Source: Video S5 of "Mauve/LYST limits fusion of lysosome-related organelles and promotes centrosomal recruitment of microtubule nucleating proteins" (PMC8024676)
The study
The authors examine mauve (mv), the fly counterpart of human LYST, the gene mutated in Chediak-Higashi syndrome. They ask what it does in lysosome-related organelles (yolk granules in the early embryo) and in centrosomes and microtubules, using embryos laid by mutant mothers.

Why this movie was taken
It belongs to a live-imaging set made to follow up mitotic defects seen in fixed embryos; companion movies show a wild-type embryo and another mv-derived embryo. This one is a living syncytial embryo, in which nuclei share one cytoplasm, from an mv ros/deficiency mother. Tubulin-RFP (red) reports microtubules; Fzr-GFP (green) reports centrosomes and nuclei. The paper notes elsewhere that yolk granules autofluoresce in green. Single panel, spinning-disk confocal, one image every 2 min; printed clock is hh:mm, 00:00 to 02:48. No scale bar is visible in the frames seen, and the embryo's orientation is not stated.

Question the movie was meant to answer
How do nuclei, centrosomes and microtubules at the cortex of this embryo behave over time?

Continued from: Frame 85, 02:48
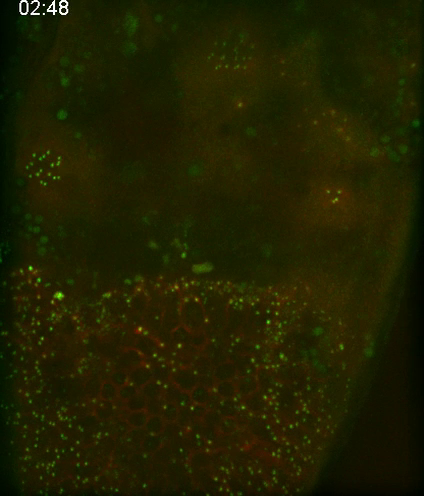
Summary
In this syncytial embryo, maternal cell-cycle proteins drive nuclei through shared cycles, while centrosomal microtubules build spindles and normally space nuclei. The first mitosis (00:04-00:10) was nearly synchronous and mostly normal, with one isolated failure whose centrosomes probably detached. Cytoplasmic flow, probably actomyosin-driven, ran one way from the start, paused at metaphase, then from 00:12 to 00:22 compressed the array and left a yolk-rich, nucleus-poor region. Misshapen nuclei and free asters appeared at its border. The second mitosis (00:20-00:28) was graded and still mostly bipolar, but border nuclei lagged or formed abnormal spindles. The third (about 00:40-01:00) crossed the array as a wave, with branched, chained spindles at the edge.

The embryo then split into two regimes. The crowded array stayed in interphase and developed a tubulin honeycomb resembling cycle 14. Sparse nuclei entered further mitoses (01:02-01:18, 01:30-01:52), and edge nuclei produced no clear daughter pairs. One spindle twice stayed in mitosis long after its neighbours left. After 01:56, free centrosomes formed clusters of up to about 20 foci, while visible divisions stopped. Cellularisation was not reported.

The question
The movie answers the question partly. Nuclei, centrosomes and microtubules were initially coordinated: paired asters at 00:00 gave bipolar spindles, then daughter nuclei at 00:10. Coordination weakened along the yolk-facing border, where 00:20 shows nuclei without clear asters and centrosome pairs without visible nuclei. At 01:12, blunt, bent spindles mostly lacked polar foci while the crowded array stayed in interphase. At 02:48, centrosomes were clustered in yolk without visible nuclei or spindles. Detachment is therefore likely, but focus limits proof, and chromosome segregation was not labelled.

The companion wild-type embryo completes four rounds by about 00:54 without an empty zone or free centrosome clusters. It does show travelling waves and one nucleus that stays Fzr-filled without a spindle at 00:28, so waves and isolated failures alone are not abnormal. The companion mv-derived embryo keeps a populated cortex but has dense patches of foci from about 01:38. Crowded centrosomes thus recur, whereas the vacated zone may be peculiar to this embryo. One embryo of each kind cannot establish that loss of Mauve is the cause.

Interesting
1. Sparse nuclei kept cycling beside an arrested array (01:02-01:52). Local nucleus-to-cytoplasm ratio may set the pause through Chk1. Confidence is high for the difference, moderate for the cause. A Cdk1 or Chk1 activity sensor, with local nuclear ablation to lower density, would test it.

2. Free centrosomes reached clusters of about 20 foci. Nucleus-independent duplication is known in fly embryos (PMC7327525). Two clusters visibly merged, but another grew from about 8 foci (01:56) to about 17 (02:30) without a visible merger, so confidence in duplication is moderate to good. Photoconverting a centriole marker and imaging full depth would separate duplication from gathering. Adding a chromatin marker would show whether nuclei are truly absent.

3. Flow moved nuclei away from the yolk-rich end almost without return, and the vacated region was never repopulated (00:12 onward). Wild-type nuclei move comparably fast at times, but to and fro, so poor recoil is as likely as excessive contraction. Either could crowd nuclei and strip centrosomes. Confidence is high for one-way flow, low for causing detachment. Myosin imaging, mild Rho-kinase inhibition and flow tracking in more wild-type and mauve embryos would test this.

